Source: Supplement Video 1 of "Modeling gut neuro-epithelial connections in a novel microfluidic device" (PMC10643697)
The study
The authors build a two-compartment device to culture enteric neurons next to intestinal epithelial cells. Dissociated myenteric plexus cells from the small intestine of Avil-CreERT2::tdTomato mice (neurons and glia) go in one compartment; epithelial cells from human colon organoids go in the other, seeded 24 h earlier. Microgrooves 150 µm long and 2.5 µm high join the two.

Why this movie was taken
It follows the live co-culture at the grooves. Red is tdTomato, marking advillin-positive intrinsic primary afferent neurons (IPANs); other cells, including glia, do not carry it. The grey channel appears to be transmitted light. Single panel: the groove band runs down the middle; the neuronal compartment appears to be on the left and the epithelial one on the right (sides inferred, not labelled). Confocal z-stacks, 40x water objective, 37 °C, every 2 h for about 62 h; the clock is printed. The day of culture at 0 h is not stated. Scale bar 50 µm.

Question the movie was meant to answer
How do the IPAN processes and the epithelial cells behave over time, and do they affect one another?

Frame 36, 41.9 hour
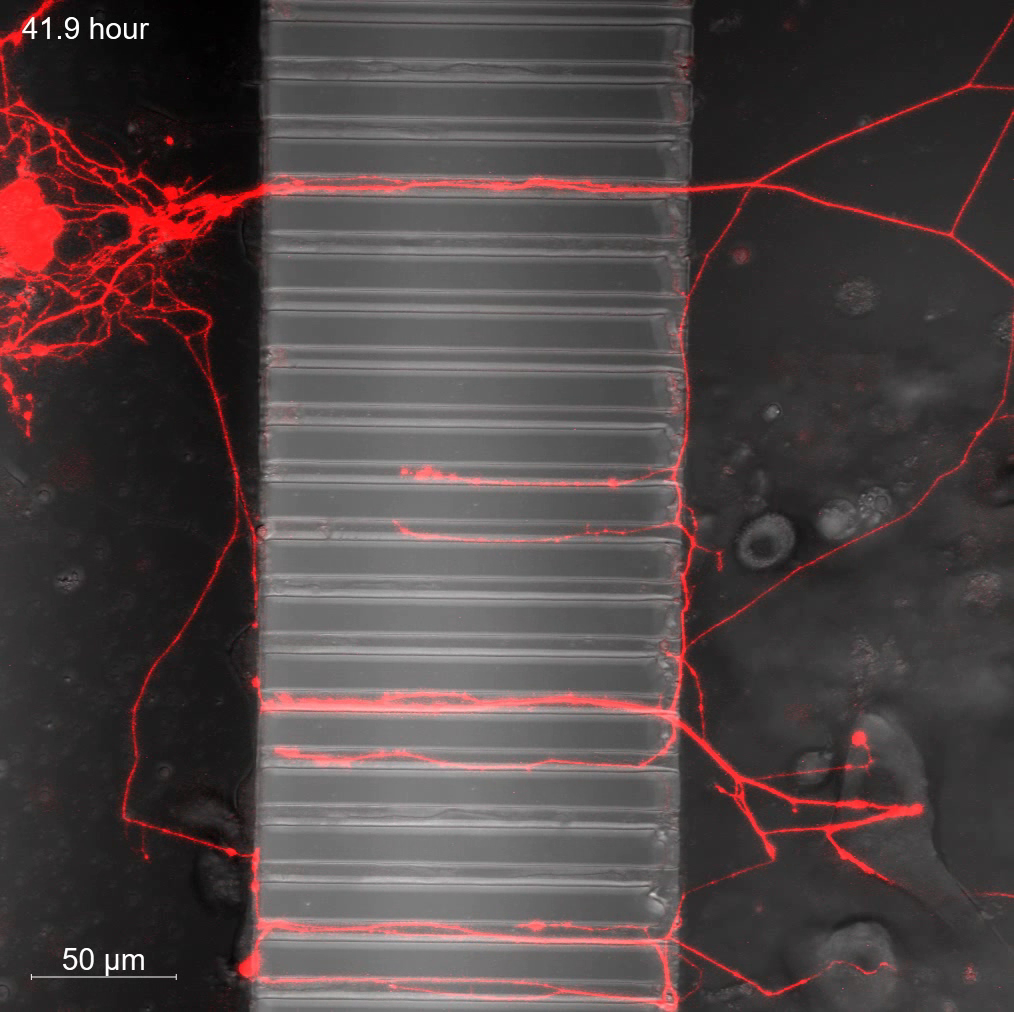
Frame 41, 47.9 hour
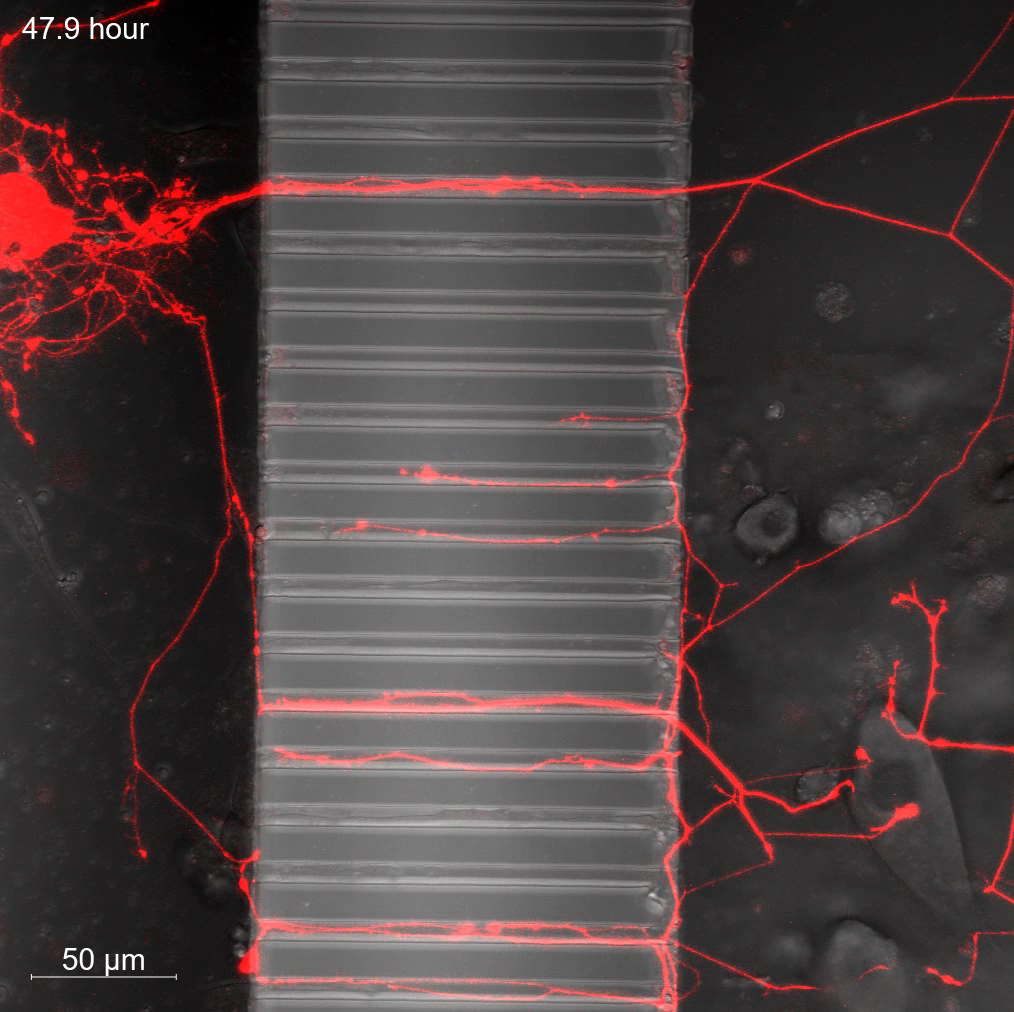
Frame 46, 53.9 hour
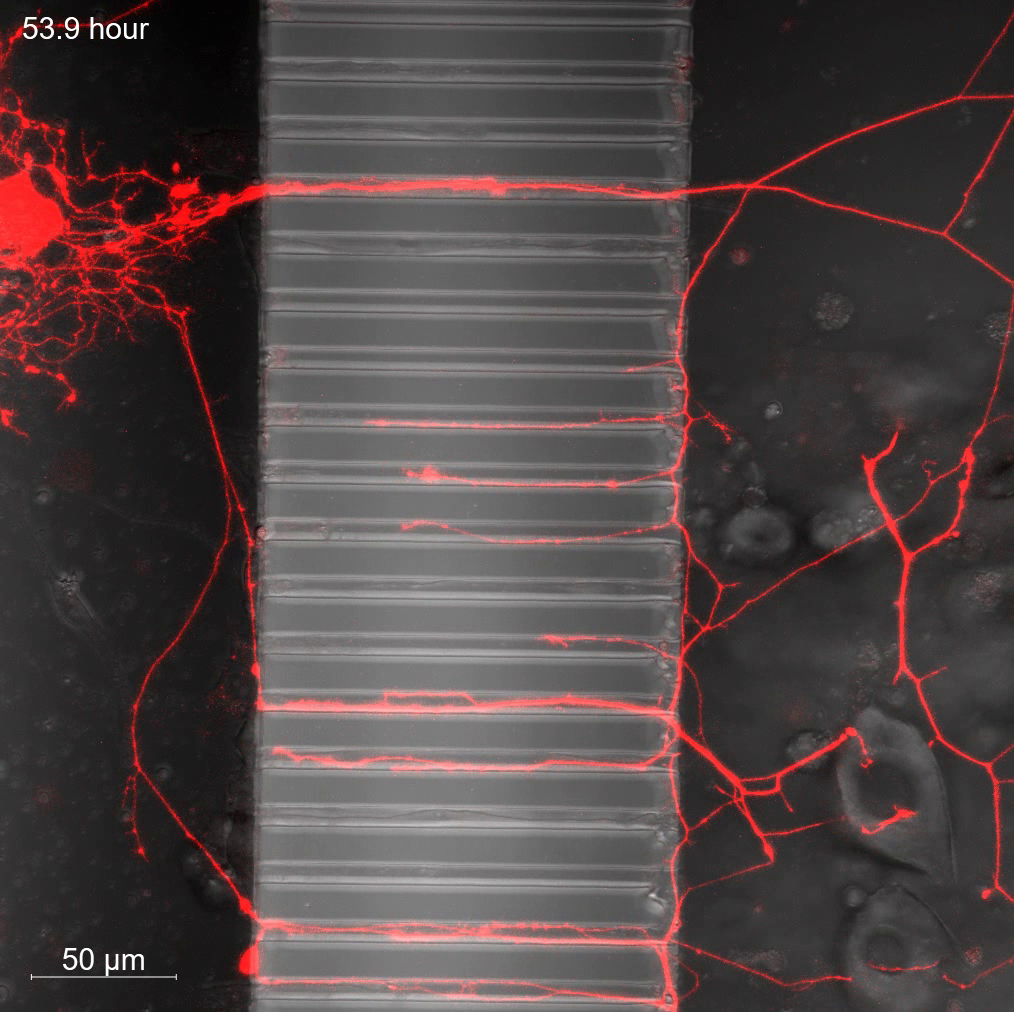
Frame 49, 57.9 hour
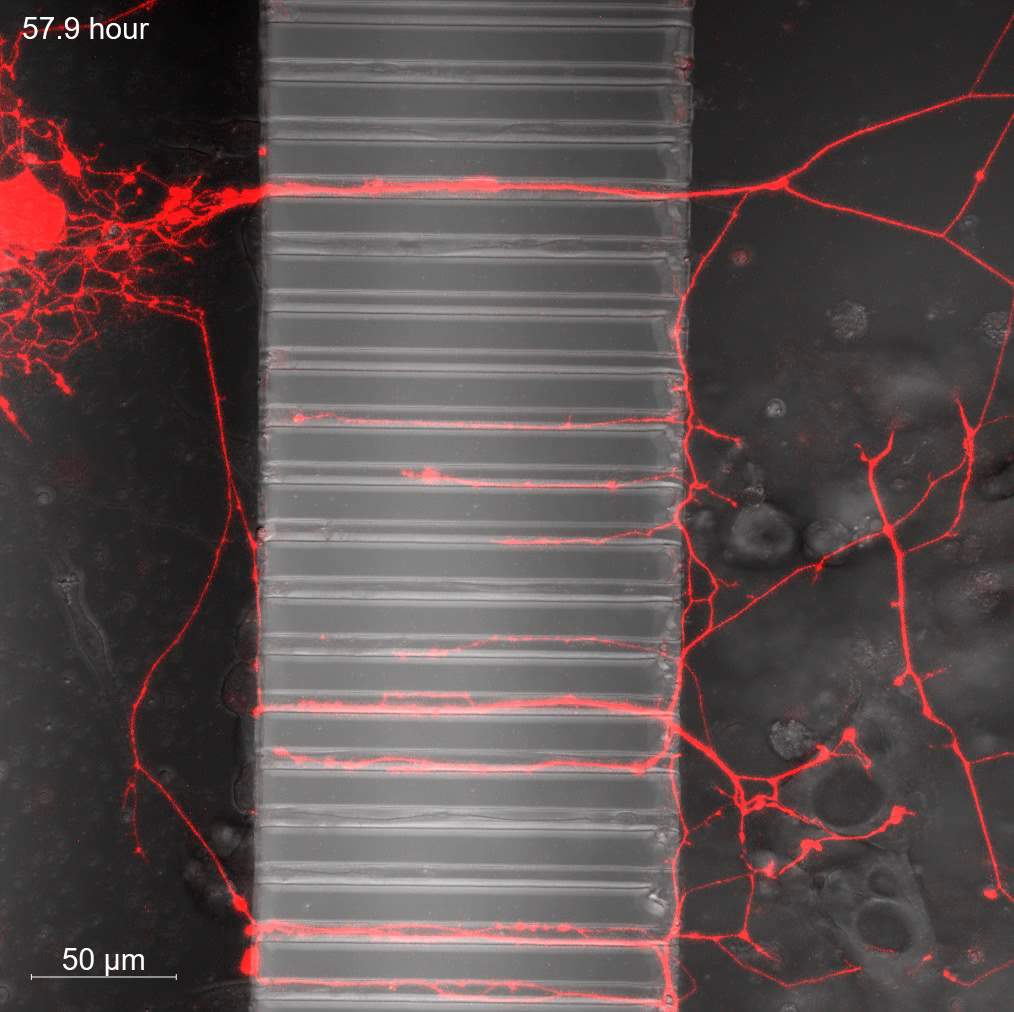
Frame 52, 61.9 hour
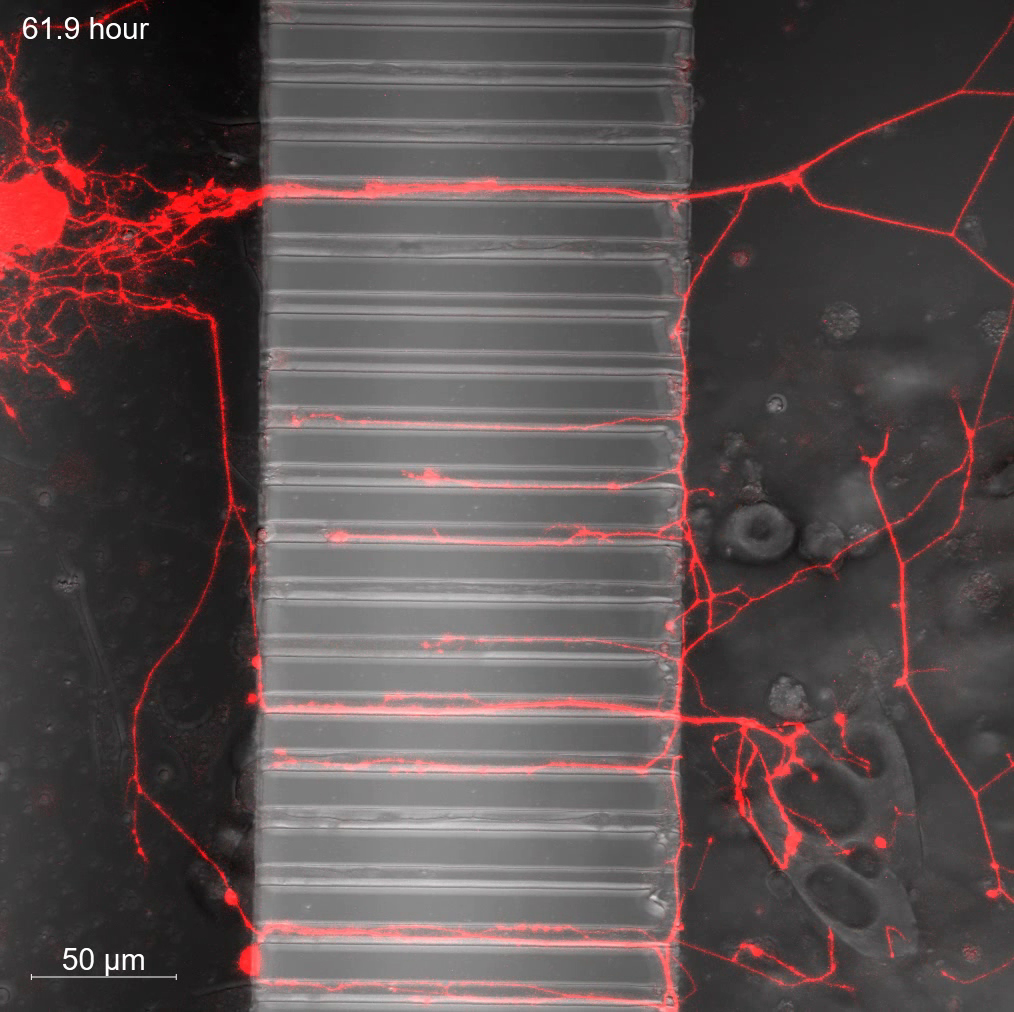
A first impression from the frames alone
One backward growth cone shuttles: it reaches nearly the same point three times, with large withdrawals between. Seen: the sprout enters from the epithelial side and its tip comes within roughly 25-30 µm of the neuronal exit at 45.9 h (frame 40). It is far back by 49.9 h, near that point again at 55.9 h (frame 47), back at 57.9 h (frame 49), and near it again at 61.9 h (frame 52). Distances are by eye. The notes call this dynamic instability but not the repeated turning point. A small unlabelled object sits at the neuronal end of this groove throughout, close to where the tip turns. Inference: a plug, an unlabelled process or a local repulsive cue triggers collapse, and the surviving shaft then regrows along the same path. Established: growth cones commonly collapse and regrow on contact with repulsive cues.

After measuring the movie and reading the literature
Nerve tip repeatedly returns to a blocked channel
One gut nerve-fibre tip grew backward along a narrow channel, twice pulled back about 50 µm and regrew, with its farthest points at or just short of a fixed obstruction that was there from the start; whether the obstruction makes it pull back is untested.

What cannot be shown comes first. With 2-h images and no marker, the movie cannot tell whether touching the object causes withdrawal, nor what the object is. One test came out against a simple blocking rule.

The behaviour itself is real. Several red fibres that crossed to the epithelial side send sprouts back into the grooves. In the groove at y~530 the tip reaches x=322 at 45.9 h, drops to 486 at 49.9 h, regrows to 340 at 55.9 h, drops to 491 at 57.9 h, and is at 324 when the movie ends. That is three near approaches within ~6 µm and two withdrawals of ~52 µm. Signal ahead of the withdrawn tip falls to near background while the shaft brightens on nearly the same path, as expected for one fibre shortening. The third approach is less sure, since a side branch appears. Only this one of six measured sprouts shuttles repeatedly.

The object spans the groove at x~325, with a round body at the mouth, and is static from 0 h. Two approaches end on it; the middle one was sampled about 5 µm short. No red is found beyond it. A second groove (y~415) has a static filled mouth ending at x~297. Its sprout reached 292, withdrew ~25 µm, came back and rested at 289-295. So in two of two grooves with static obstructions the tip stops at the face. In an unobstructed groove (y~755) a sprout ran to the mouth and held for ~20 h.

The counterexample is groove y~985. It too was filled at the neuronal end at 0 h, to x=401. That zone receded while a red sprout ran into it and on to the mouth. It looks like an unlabelled process or cell that moved (inference). Thus occupation alone does not stop an axon; a fixed plug may. Other contrary cases: groove 475 stops with nothing visible, groove 365 withdraws with nothing visible, and the second plugged sprout ends resting at its plug. Both long withdrawals stop near x~490, where the shaft lies on the wall, so adhesion may set recoil length (inference).

The paper does not report this. Fig. 6c is this field at 0 and 62 h and shows endpoints only. Retraction, regrowth and contact collapse are well known; seven searches found no report of axons retesting a plug. I rate it a modest new case, useful mainly as a caution that groove occupants can shape apparent axon behaviour here.

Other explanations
1. Spontaneous instability, turning place a coincidence. For: groove 365 makes a short probe (to 600-606) withdrawn with no visible object near it; only 1 of 6 sprouts shuttles. Against: both static-obstruction grooves stop within ~8 px of the face. ~25% for place; ~50% for the trigger.
2. Separate axons replacing one another. For: new branch and brighter 600-650 shaft in frames 51-52. Against: shaft never lost, same path, no doubling at 500-560. ~5% for the first two approaches, ~20% for the third.
3. Repulsion by an unlabelled living cell or process. For: the preparation is ~75% glia; unlabelled structures that move are seen in grooves 985 and 640. Against: in 985 the sprout passes, and in 530 and 415 the object does not move for 62 h; no marker. ~20%, cannot tell.
4. Imaging artefact (focus, bleaching, duplicate frames). Against: shaft persists and brightens while the tip leaves; neighbours do not blink together. Under 3%.
5. Adhesion-limited recoil: both withdrawals end near x~490, where the shaft lies on the groove wall. Compatible with the main reading; n=2 in one sprout; inference, ~40%.

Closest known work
Nearest: PMC3705140 (opened in passages), growth cone collapse in NG108-15 cells; it says alternating collapse/retraction and outgrowth are integral to pathfinding, cites 10-80 µm retractions in minutes and regrowth along remnants. Same: size of retraction and regrowth. Left as new: an enteric sensory axon in a groove, returning to near the same point at a fixed obstruction.
PMC7076157 (opened in passages): growth cones stall and collapse on contact with oligodendrocytes; identified CNS glia, no groove.
PMC4515553 (opened in passages): mechanics of axons in channels, U-turns and axon diodes; no repeated approach in the passages.
PMC11497309 (opened, keyword passages only): channel width and axons; only Methods passages came up.
PMC10880301 (abstract only): vagal afferents in a compartment device; different behaviour.
Seven searches gave no report of this; limited to openly licensed titles and abstracts.

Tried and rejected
Dimming, focus or duplicate frames (rejected). Threshold dependence (raw threshold 50 broke thin shafts, and 35 also did in frames 46-47; background subtraction removed this for y~530). Object appearing only with the tip: rejected, present at frame 1. 'Any occupied groove stops the axon': rejected by y~985. 'Withdrawal needs a visible obstacle': rejected by groove 365. 'A stop needs a visible obstacle': rejected by groove 475. y~640 as a clean unobstructed control: rejected, because an unlabelled moving structure is in it; its tip went 393-394 to 419 and detached red specks lie at 306-320. Automatic survey of all grooves for plugs by roughness or red step: not usable, because resident red fibres trigger it. Lower-ridge brightness step detected the moving zones but not the static ones.

